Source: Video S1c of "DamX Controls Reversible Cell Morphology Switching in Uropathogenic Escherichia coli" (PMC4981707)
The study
Uropathogenic E. coli can take on different cell shapes during a bladder infection. The authors look for bacterial genes involved, using flow chambers, and test whether changing the level of one cell division gene, damX, from an arabinose-inducible plasmid affects the cells.

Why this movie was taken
It is the vector control for the damX overexpression experiment. Strain UTI89 (a human cystitis isolate) carries pBAD33, the plasmid backbone without the damX insert. Bacteria were seeded on a glass slide in a flow chamber and exposed throughout to medium with 0.2% arabinose, as the label in the frames says. In the overexpression experiment the medium was EZ, flowing at 37°C. Single panel, greyscale transmitted light, no fluorescent marker, 40× objective; the methods describe time-lapse images as composites of 26 focal slices 0.5 µm apart. The companion videos were taken at 10 min intervals, and the methods give the same interval; no clock is printed. 24 frames. Scale bar 20 µm.

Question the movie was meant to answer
How do the number, length and arrangement of bacteria carrying the empty vector behave over time under arabinose?

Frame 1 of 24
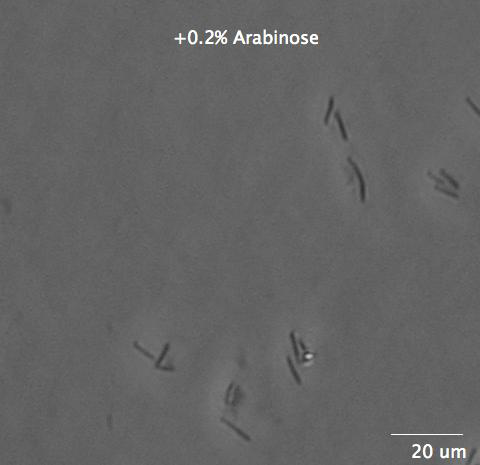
These are uropathogenic E. coli growing on glass under flowing medium. A rod lengthens by inserting new peptidoglycan along its side wall; at midcell, FtsZ assembles a ring that recruits the division machinery, which builds the septum and splits the cell. DamX is one of the later recruits, an inner-membrane protein whose SPOR domain binds septal peptidoglycan. In other work, excess DamX inhibits division and cells become filaments (PMC7642682). As labelled, arabinose should switch AraC to activating pBAD, but no damX insert lies downstream, so the movie asks whether arabinose, plasmid and flow leave the division cycle intact. One caution: the rods on the right also appear, cell for cell, in the companion control labelled pSKdamX in glucose, so this recording's strain and medium are uncertain.

At the start, the glass is sparsely colonized by somewhat fewer than twenty visible rods, mostly in loose groups of two to four, with wide bare areas between. Such groups are probably recent sisters that stayed close, though cells could also have settled together. Most rods are roughly 5–10 µm, long for E. coli but plausible for fast growth in rich medium. One gently curved rod reaches about 13 µm; it may be nearing division or be two sisters still end to end, since no septum is resolved. Fainter rods probably lie out of focus or partly off the glass. No long filament lies within view, but one rod is cut by the right edge; the companion's wider view shows it is about 18 µm long. Growth and division cannot be judged from one frame.

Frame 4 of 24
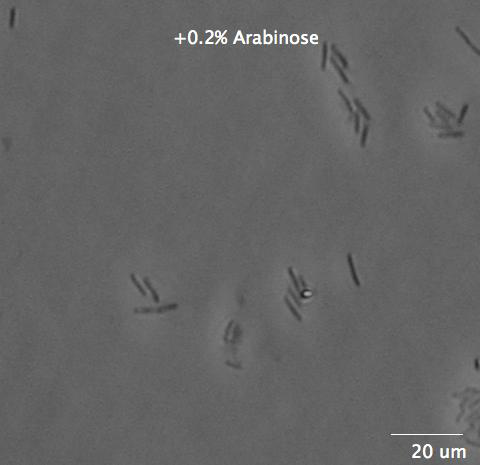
The bacteria are completing division cycles, so nothing in this strain or medium is blocking septation this early. In the uppermost chain, two rods became four short cells, and those still attached then lengthened again. The neighbouring curved rod first lengthened to about 15 µm and kinked near its middle, then resolved into about four separate rods lying partly side by side. That supports the earlier guess that it was sisters still end to end, already preparing the next division. The three-cell group near the right edge now has about six members. At the likely 10 min interval, this all took some 30 min, fitting fast growth in rich medium.

Attachment changes the count as well as division does. One of the four short daughters in the upper chain disappeared, and the rod below centre shrank in steps from about 10 to 4 µm, so daughters are probably carried off by flow after division. Two lone rods appeared on previously bare glass, probably cells that had detached elsewhere and settled. The dense cluster at the lower right came into view mainly because the whole field drifted. In the lower left group, a diagonal rod divided into two parallel cells and its upright neighbour vanished while the bottom rod jumped from about 7 to 10 µm in one interval. That is too fast for growth, so the neighbour probably swung down end to end with it. The resulting 12 µm rod is therefore probably two cells; no filaments have formed in view.

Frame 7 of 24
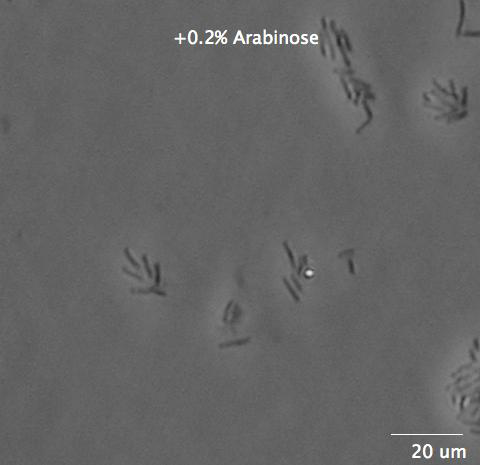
Division keeps pace with elongation, so the rods multiply without becoming filaments. The 12 µm rod in the lower left group behaved as two cells end to end: within one interval only a shorter rod lay there, while another cell stood upright beside its neighbours, apparently hinged up on one pole. The remaining rod lengthened and now looks like two cells, bringing the group to about six. The lone rod right of centre shortened abruptly, probably when one daughter washed away; the other regrew and became two angled cells about 20 min later, assuming 10 min frames.

Daughters often hinge at their new poles, as at the upper right corner, then probably slide alongside each other as growth pushes them. Repeating this would produce the fan now holding roughly ten cells. The bent tip of the upper chain, about 11 µm, is probably two sisters still joined.

Growth is uneven: a rod below centre doubled from about 4.4 to 8.8 µm in three intervals, while the faint pair above it barely changed. Cells leaving make the count an underestimate of division.

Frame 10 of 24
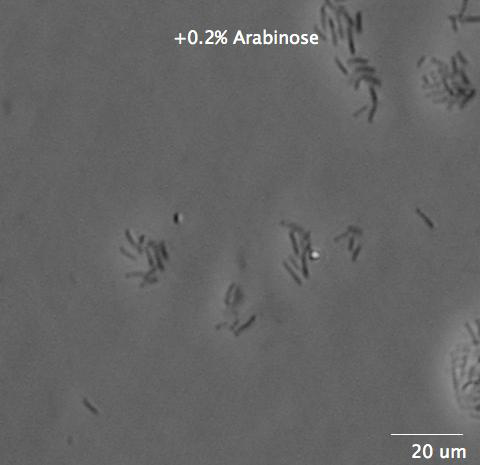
The bacteria went through roughly one more round of division, with septation still matching elongation. The two angled cells right of centre lengthened into a T, then became about four shorter cells; the lower left group grew from about six to ten or more. The rod below centre divided promptly, and at least one daughter has already regrown to about 7 µm. The faint pair above it still has not grown, so it may be dormant, dead or not bacterial.

The bent tip of the upper chain split into a long rod and a shorter one at an angle, supporting the two-sisters reading. Just above, several short rods now lie side by side, consistent with sisters sliding past each other after division. The fan has roughly doubled into a rounded patch with overlapping cells, probably as crowding tilts some off the glass.

Two new lone rods appeared on bare glass, probably settled from the flow. The right-hand one lengthened from about 5 to 7 µm over two intervals, so it arrived growing.

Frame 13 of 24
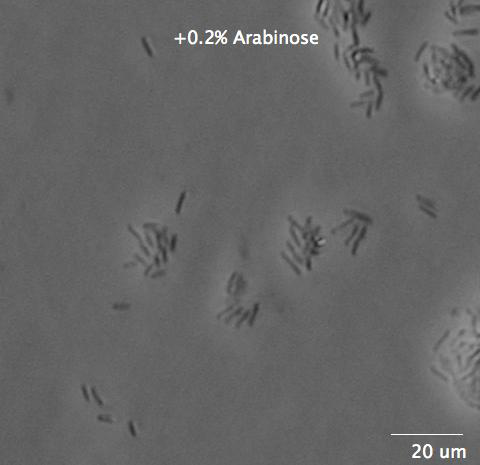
Division still keeps up with elongation, and sliding after division is now visible directly. The right-hand lone rod, about 8 µm long, kinked into two offset cells by the next frame. These then slid alongside each other and grew to about 6 µm each, firming up the earlier guess. The sisters probably shift as they elongate because adhesion holds them near the glass. The lower left settler likewise lengthened, then divided into a side-by-side pair.

Below centre, division leaves about five nearly parallel rods; the faint pair above still does not grow. At the upper chain's tip, both members lengthened for two intervals, then gave way to about four shorter cells. The rounded patch and the right-edge colony became denser or wider, with overlapping cells suggesting some growth off the glass.

Settling continues: compact spots beside the left group and at lower left were each replaced by a flat rod, probably cells held by one pole that then lay down. No filaments appear.

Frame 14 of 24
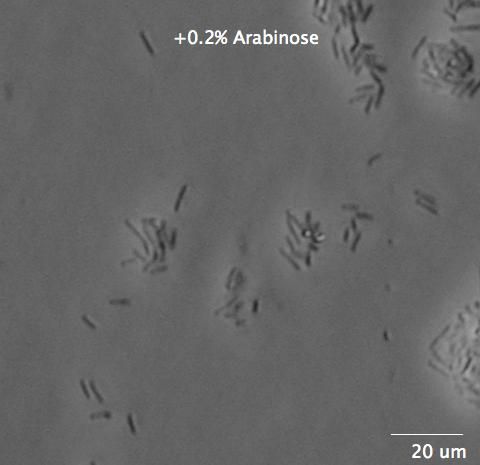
Elongation and division are both running, but out of step from cell to cell. The lone upper-left rod grew from about 6 to 7.5 µm, and the rod beside the left group and the lower-left singles also lengthened. Gains of roughly 15–25% in one interval suggest doubling in about 30–50 min, assuming 10 min frames.

Right of centre, the roughly 8 µm top rod was replaced by two offset rods of about 5 µm, and the angled rods below by about three short cells, consistent with several near-simultaneous divisions. Below centre, the parallel rods became a jumble of shorter cells, so recent sisters are only loosely held; some may have detached.

A curved rod above the right-hand pair and a rod at far left appeared on bare glass, probably settlers. The evenly spaced spots lower right may be one drifting cell caught in successive focal slices, so they are not safe to count as arrivals.

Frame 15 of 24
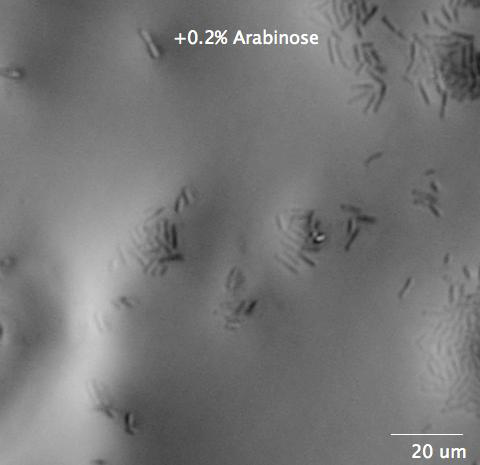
The crowded colonies flatten abruptly between these two frames. In the last frame, the right-edge colony and the rounded patch were compact, overlapping mounds; now their cells show as broad sheets of separate rods lying side by side, and both reach farther over the glass. Something pressed or drew the upper cells down, probably the same passing bubble or thin liquid film that distorts the light here. One interval is too short for growth to do this. The shaded, pale cells at left probably reflect that distortion, not lysis; divisions there cannot be counted reliably.

Division continues at near-normal lengths. The right-hand pair, each about 6–7 µm, was replaced by a loose cluster of about five shorter rods, consistent with both dividing plus one settler. The roughly 8 µm rod beside the left group gave way to shorter rods at an angle, so division and hinging recur there. Out of step with them, the upper-left rod still lies in one straight line, about 8–9 µm long, though inverted contrast hides any septum.

The isolated spots lower right are gone, supporting a passing cell, while a new rod lies left of the right-edge colony.

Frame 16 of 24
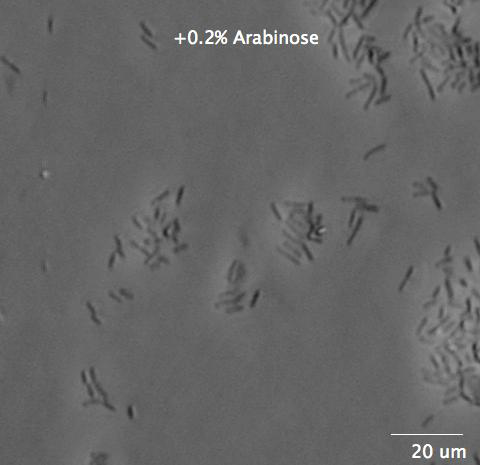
The flattened colonies have stayed spread after the light returned to normal. The right-edge colony now covers roughly one and a half times the area it had two intervals ago, against under a tenth per interval before, and its rods lie loosely at many angles where they had been piled up. So much new ground is redistribution of cells already there, not a burst of division. The patch's dark core likewise now resolves into separate rods over a wider area. The pale cells at left are ordinary dark rods again, which supports an optical cause for that paleness.

The division cycle is still intact: the upper-left rod has become two offset rods of about 5 µm, so its late split was only lack of synchrony. Cells that did not divide kept elongating at the earlier pace: the curved rod above the right-hand cluster grew from about 6 to 7 µm, and the one beside the right-edge colony from about 6.5 to 8 µm. The lower-left bacteria form a branching chain of about five or six, and the rod above them is kinked midway, probably two sisters still joined. One of the neighbouring pair at lower left is missing, probably detached. The column of spots at far left may again be one drifting cell. The faint pair remains unchanged.

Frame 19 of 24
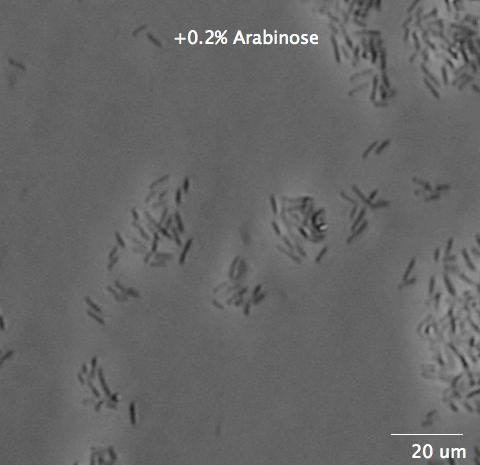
The bacteria passed through roughly another round of division and still made no filaments. The curved rod above the right-hand cluster lengthened for one interval to nearly 9 µm, then resolved into two offset rods of 5–6 µm. The rod beside the right-edge colony kinked at about 9 µm and became a V-shaped pair. The kinked rod at lower left is now two separate rods, confirming joined sisters.

At upper left, one sister disappeared, probably detached, while the other grew from about 7 to 8.5 µm before giving way to two angled rods. The lower-left single grew from about 4.5 to 7 µm over three intervals, fitting the earlier doubling estimate, although an initial tilt could exaggerate it.

Attachment remains reversible: a newcomer left of the right-edge colony lengthened for one interval, then vanished, so even growing cells can leave. The far-left spots were gone by the next frame, supporting a passing cell. The spread colonies did not draw back into mounds, and now expand more slowly again; where inner rods overlap, growth is probably beginning to restack them. The faint pair remains unchanged.

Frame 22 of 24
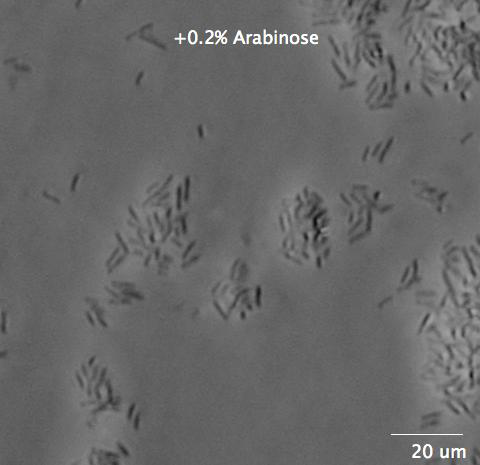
The division cycle stays intact while cells exchange more actively with the flow. The lower-left single, about 7 µm before, split within about one interval into two rods that now overlap side by side. The pair above the right-hand cluster has become three: probably one sister divided into two short cells, while the other, now about 7–8 µm, has not. The two upper-left rods have drifted out of step too. The upper one grew from about 4.5 to 7 µm over two intervals and has now become two offset cells; the lower, about 5 µm at first, is still one unbroken rod of over 9 µm. That is doubling in roughly 35–40 min at the assumed 10 min spacing, so late growth shows no slowing.

At least four short rods appeared on bare glass to the left in one interval and were still there in the next, so they probably settled together after shedding elsewhere. Meanwhile, outlying rods at the right-edge colony disappeared, and the central cluster lost its long outer rods and became a compact group of shorter cells, consistent with division, rearrangement and some detachment. The faint pair remains inert, and no filaments appear.

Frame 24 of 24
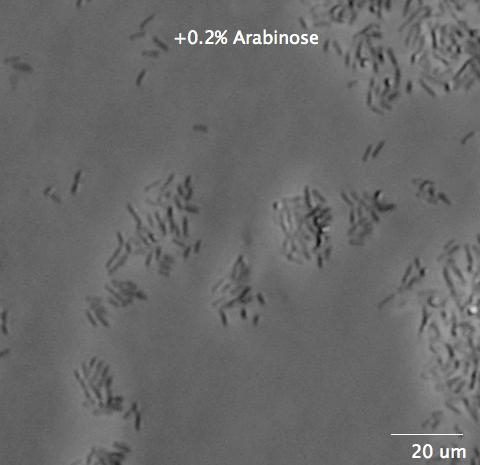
The bacteria keep elongating and dividing to the end. At upper left, the long lower rod has split one interval after its partner did, giving four cells of about 4–5 µm. In the pair above the right-hand cluster, the longer member has vanished, probably detached before dividing.

The settlers on the left are viable: one became two angled cells, while another lengthened from about 5.5 to over 7 µm. A third turned in place through nearly a right angle, suggesting a loose, local attachment. In the central and right-hand clusters, long rods gave way to shorter cells, consistent with several divisions plus rearrangement.

Over about 230 min, assuming 10 min frames, fewer than twenty rods became crowded colonies of probably a few hundred, partly because drift brought a large colony into view. Among the groups visible throughout, the area covered by cells rose only about fourfold, whereas rods doubling every 40 min would give some fiftyfold. Loss to flow, and overlap that hides cells, must account for the difference. No filamentation occurs here. Whether that shows arabinose and the backbone to be harmless is unsafe, because the same cells appear in the companion movie labelled pSKdamX in glucose. Without a reporter, pBAD activity is unmeasured as well.

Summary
Surface-attached UTI89 rods elongate and then divide near midcell. Each cycle restores short cells, some of which flow removes or redistributes. Times assume 10 min frames. At 0 min, fewer than twenty rods, mostly 5–10 µm, lay in small groups. By 30 min some had completed divisions, and by 90 min the left group had grown from three cells to ten or more. By 130 min cells were dividing out of step, and daughters had slid alongside each other. At 140 min the two densest colonies flattened abruptly from overlapping mounds into sheets of rods, and they stayed spread afterwards. Settlers founded new clusters: the lower-left bacteria went from a few separate rods at 130 min to a packed group by 230 min. Isolated rods tracked early, midway and late all doubled in length in roughly 35–50 min, so growth did not obviously slow. By 230 min the field held crowded colonies of probably a few hundred cells, part of them brought in by drift. One faint pair never visibly grew; it may be dormant, dead or not bacterial.

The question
The bacteria in this recording multiply as ordinary rods, in expanding clusters separated by bare glass. Length is answered clearly: no filaments form in view, and isolated rods typically reach 7–10 µm before dividing into cells of 4–5 µm. A companion damX movie labelled with the same arabinose dose contains a rod of about 40 µm by its seventh frame, longer than any rod here. Arrangement is also clear, from small groups (frame 1) to side-by-side clusters (frame 14) and crowded colonies (frame 24). Number is answered only partly, because settlement, detachment, overlap and field drift prevent an exact division rate.

The control itself is in doubt. In all 24 frames, the right part of this movie shows the same cells as the left part of the uninduced control, Video S1b, which is labelled pSKdamX in 0.4% glucose. Both cannot be labelled correctly, so the two files are not independent controls, and the strain and sugar here need the original records. If the glucose label is right, the movie says nothing about the empty vector under arabinose.

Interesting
1. Sisters repeatedly slide or hinge side by side after dividing (frames 11–16). In K-12, such sliding occurs on agar but not in liquid, and falls without the lipoprotein Lpp (PMC2818839); polar adhesion also drives daughters to rearrange (PMC5856753). Surface adhesion is thus a plausible cause here, but still a guess. The sliding is well supported. Deleting lpp, agn43 or fim genes would separate cell–cell from surface adhesion.

2. The right-edge colony gained roughly half its area in two intervals (frames 14–16), far faster than growth, when the light was distorted. A passing bubble or thin film probably pressed the mound flat. The spreading is well supported and its cause is inferred. It suggests that piled cells are only weakly held together; passing a bubble deliberately would test this.

3. Growing cells detach, and new arrivals attach and divide (frames 19–24). In groups visible throughout, cell-covered area rose only about fourfold, against some fiftyfold expected from a 40 min doubling, so many descendants probably left or lie hidden in stacks. Flow may therefore seed new clusters from existing ones, but the settlers' origin is unknown. Differently labelled upstream and local bacteria, tracked at several flow rates with and without type 1 pili, would test this.

